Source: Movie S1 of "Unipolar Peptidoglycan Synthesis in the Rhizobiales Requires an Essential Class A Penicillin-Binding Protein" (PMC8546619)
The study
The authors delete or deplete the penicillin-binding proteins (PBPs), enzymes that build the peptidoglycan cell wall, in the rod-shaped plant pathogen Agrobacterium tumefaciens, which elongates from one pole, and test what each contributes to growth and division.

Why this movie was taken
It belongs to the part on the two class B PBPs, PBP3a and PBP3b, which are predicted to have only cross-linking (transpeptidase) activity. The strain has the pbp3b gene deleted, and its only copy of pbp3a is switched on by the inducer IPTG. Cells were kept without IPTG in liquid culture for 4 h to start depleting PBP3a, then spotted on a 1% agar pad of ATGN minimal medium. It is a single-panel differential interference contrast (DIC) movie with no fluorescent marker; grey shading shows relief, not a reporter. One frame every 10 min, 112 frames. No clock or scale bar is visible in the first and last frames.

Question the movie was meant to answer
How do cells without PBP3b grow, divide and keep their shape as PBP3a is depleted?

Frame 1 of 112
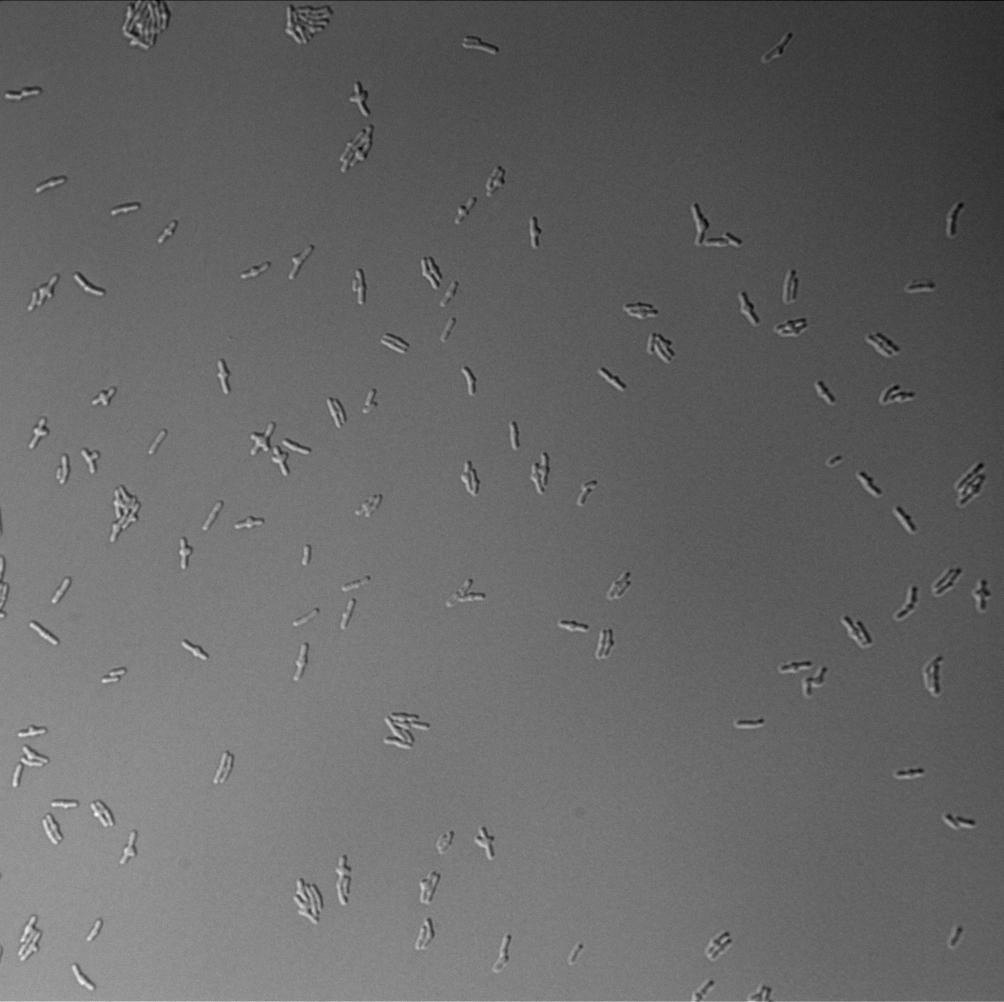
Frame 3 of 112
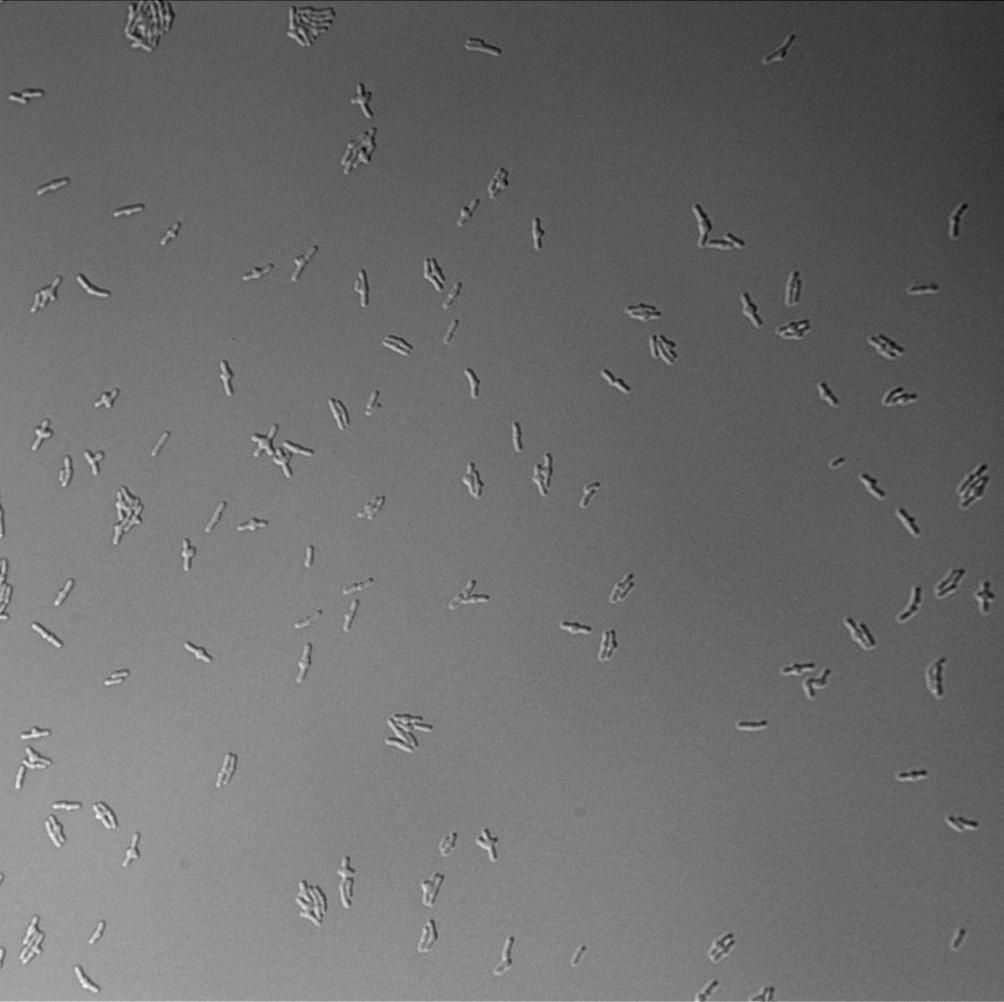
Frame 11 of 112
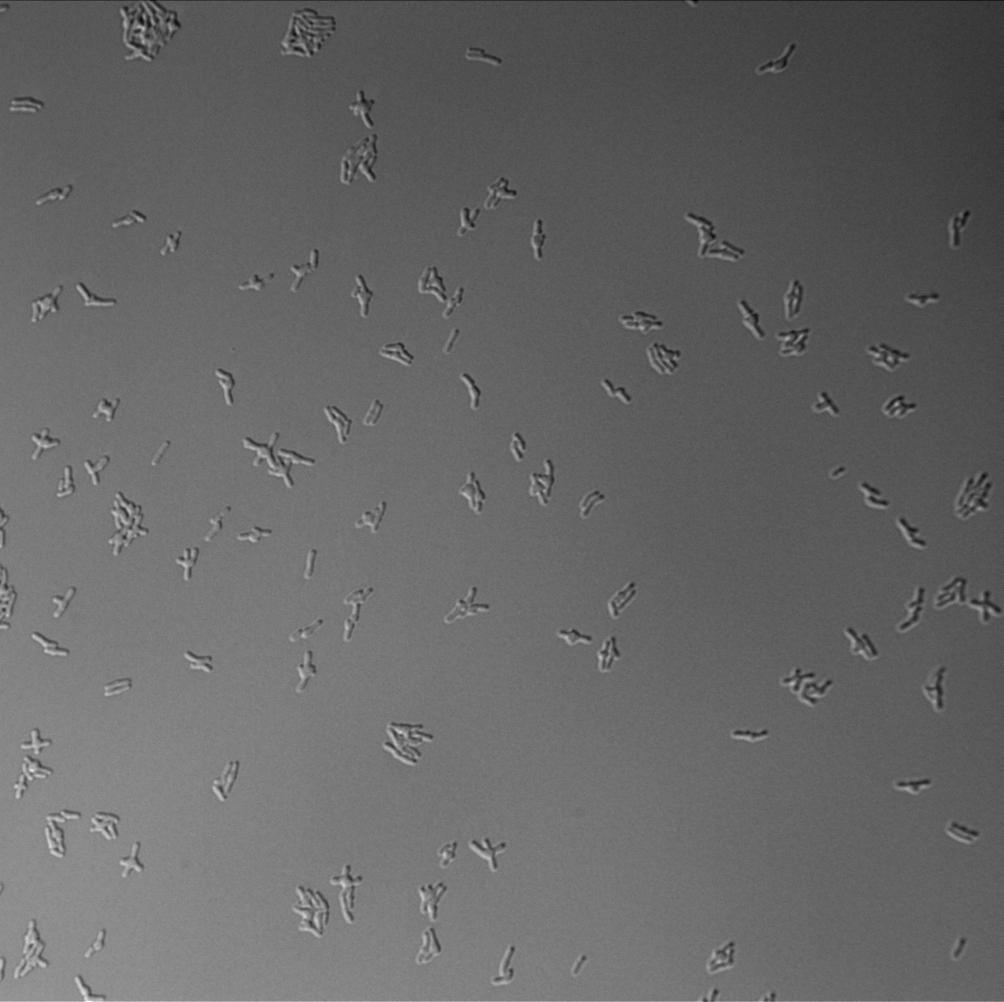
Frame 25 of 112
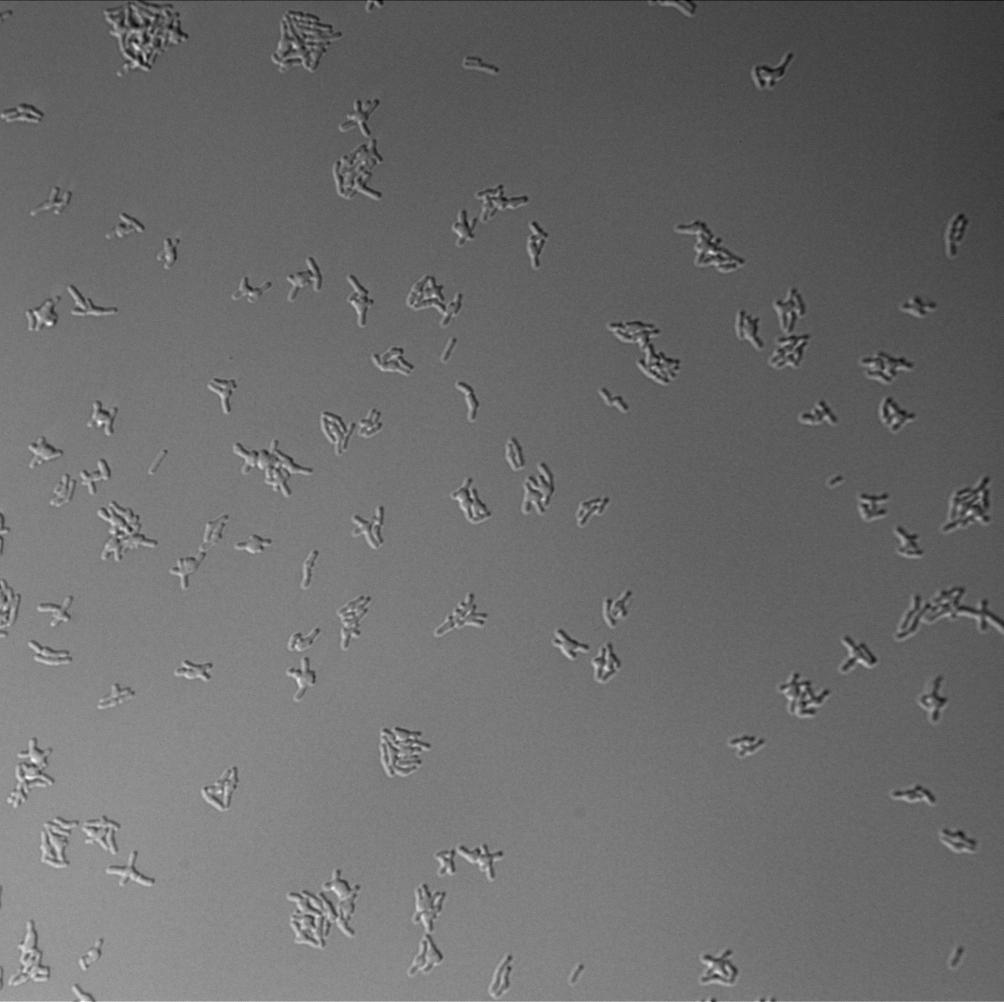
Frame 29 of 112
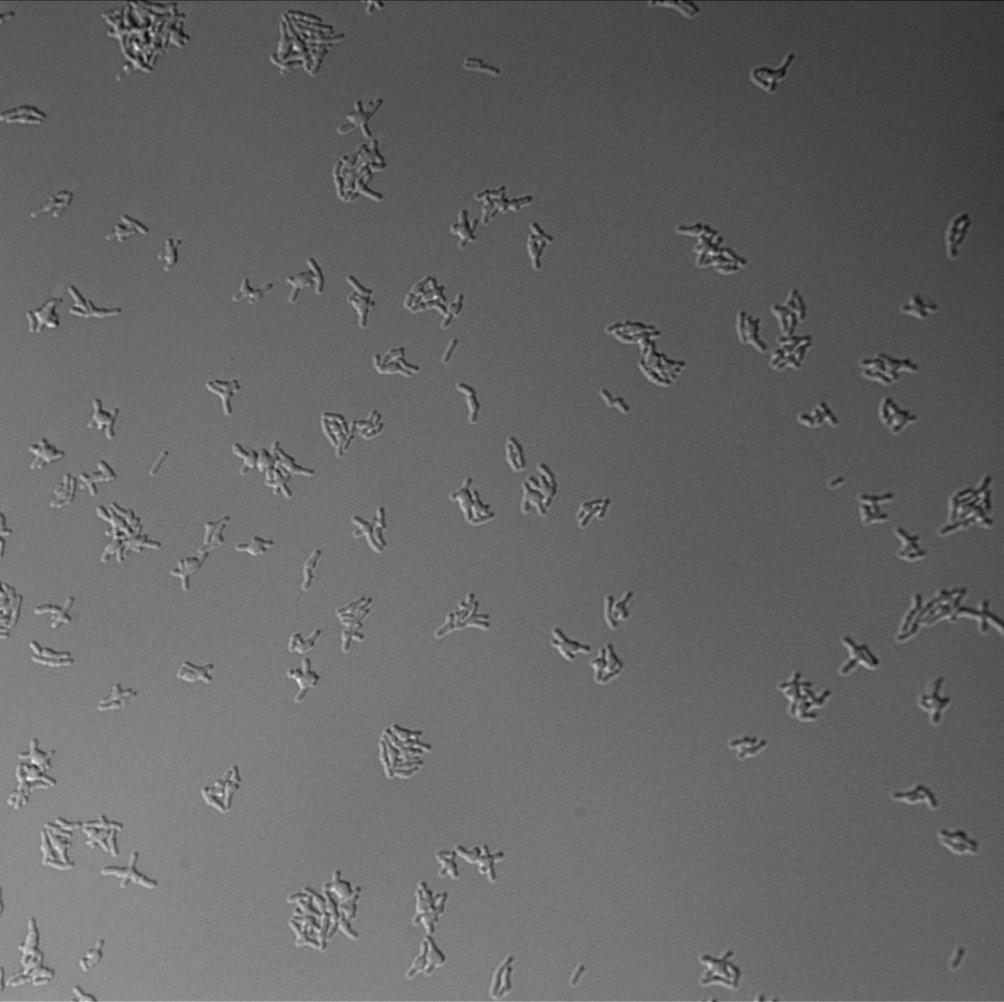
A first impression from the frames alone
Blocked cells often make a pair of new arms at midcell, as if each trapped daughter grew its own new pole. Seen: several single rods gain two shoulders on opposite sides of midcell. These become the two long arms of a cross, at about rod width, while the two halves of the original rod hardly lengthen. Known: in A. tumefaciens each daughter normally grows from the new pole made at the septum, and old poles are largely inert. Inference: two arms and two silent halves is what two daughters would produce if each tried to grow from its new pole while still joined at an unresolved septum. Branching may then be normal new-pole growth in a trapped geometry rather than wholly new polarity. X, Y and offset-pair shapes could be variants of how the two trapped poles slip past each other. Some cells show only one arm or bud, and DIC cannot show where wall is inserted.

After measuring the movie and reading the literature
Division-blocked bacteria can sprout paired arms at midcell
When this rod-shaped bacterium is losing the enzymes that build its dividing wall, 14 of 36 scorable single cells grew two outgrowths on opposite sides of the middle; in the ten measured, the original ends moved apart far less than the new arms did, but whether each arm belongs to one unborn daughter is untested.

The cause is untested. The reading that each trapped daughter grows its own new pole needs growth-pole and old-pole markers, wall labelling and a compartment test, none possible in this one-channel DIC movie. The one extra prediction I could check came out mostly against it.

Agrobacterium tumefaciens normally elongates from the new pole made at the last division, and the old pole is largely inert (established knowledge; source text). The question is what happens when the septal cross-linking enzymes PBP3a and PBP3b are both being lost.

What is seen: after drift removal, 14 of 36 scorable rods made outgrowths on both sides of midcell, 16 kinked or slipped at midcell into offset rods, and 6 made one arm or a bulge (by eye, one scorer, not blind). In ten chosen crosses the old ends moved apart by a median of 1.1 px between frames 10 and 25, the arm tips by 13.7 px. The tracker gave about 20 px for a normally elongating rod and at most about 2 px for non-growing ones. So in these crosses most growth goes to the arms. The halves are not fully silent: over frames 1-25 their span rose by up to 7.7 px.

For the daughter reading: in slip cells 69 and 41 each rod extends past its sister, and cell 72 looks intermediate. But slip cells may simply have divided on leftover PBP3a. Against it: if half plus arm acted as a daughter, the next outgrowths should lie along the arms. Only 4 of 14 crosses did this; 7 swelled at the shared junction or stalled, and 3 were unclear. Arms can also be single, unequal or about two hours apart. One shared midcell zone that swells and splits into ectopic poles explains these cells as well or better. I put the two at about equal odds.

The other two movies test different perturbations and cannot replicate this.

The paper reports failed division, midcell swelling and lysis, likened to FtsW loss. Its Fig. 2D apparently shows two of these very cells without describing the arms. Fig. S1F shows poor viability; Fig. S5 lacks the double depletion. The nearest paper opened summarises FtsA and FtsW depletion as growth repeatedly redirected to midcell, with ectopic poles and asterisk-shaped cells; in mycobacteria unseparated septa grow DivIVA-marked side poles. What remains is a count and a length measurement in this one strain and movie, and the 2019 primary paper was not available to check.

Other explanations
1. One shared, unresolved midcell growth zone swells and splits into ectopic poles, with no daughter identity. FOR: 7 of 14 crosses swell at the junction or stall, uneven arms, one-sided cells; close to the group's summary of FtsA/FtsW depletion. AGAINST: pairing in 14 of 36, the slip cells, and 4 of 14 with next shoulders along an arm. About 45%. Both processes may occur in different cells; DIC cannot separate them.
2. Incomplete depletion: slip cells divided on leftover PBP3a (only 4 h of pre-depletion). FOR: 69 and 41 look like separated sisters. About 50% for part of the 16 slip cells, under 10% for the 14 crosses. If true, slip cells are weak evidence about blocked cells.
3. Tip splitting of the existing growth pole, as in popZ loss. AGAINST: outgrowths start at midcell and old ends stay rod-like. Under 5%.
4. Overlapping cells, focus or drift artefact. AGAINST: isolated rods followed from frame 1, drift removed, controls behave. Under 3%.

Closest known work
NEAREST OPENED: PMC8416486, same group: citing Howell et al. 2019, without FtsA or FtsW growth is redirected to midcell in each cell cycle and, as division has not occurred, "ectopic growth poles form resulting in an asterisk-shaped cell"; also ectopic poles at midcell bulges in DipM depletion. Same: species, midcell origin, branched outcome, related septal pathway. LEFT AS NEW in what I read: the count (14 paired, 16 hinge or slip, 6 single of 36) and the tip measurement in 10 crosses. Howell et al. 2019 was not found in the searches and was NOT read; it may already show paired arms.
PMC5430687 (opened): M. smegmatis without Ami1 fails to separate, and DivIVA-marked ectopic poles form at the septum and extend as lateral branches. Same idea, with a marker; different phylum and a separation enzyme.
PMC5686542 (opened): loss of PopZ in A. tumefaciens splits growth poles into Y and X cells; similar shapes, different origin.
PMC5900048 (opened): min mutants, some branched cells; not this mechanism.
PMC12338722 (opened): the division site becomes the new growth pole in mycobacteria; background.
PMC8546619 (opened): source.

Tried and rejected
Paired arms as the rule: rejected, 14 of 36. Next outgrowths along the arms as the rule: rejected, 4 of 14; my first report said "often" from five chosen cells, which was too strong. Wholly silent halves: rejected, old span grows up to 7.7 px. Simultaneous onset of both arms: not general (63). Old span as a test in slip cells: not usable, halves pivot and slide. Compartment separation from DIC grooves: cannot be decided. Drift or splice artefact: rejected.

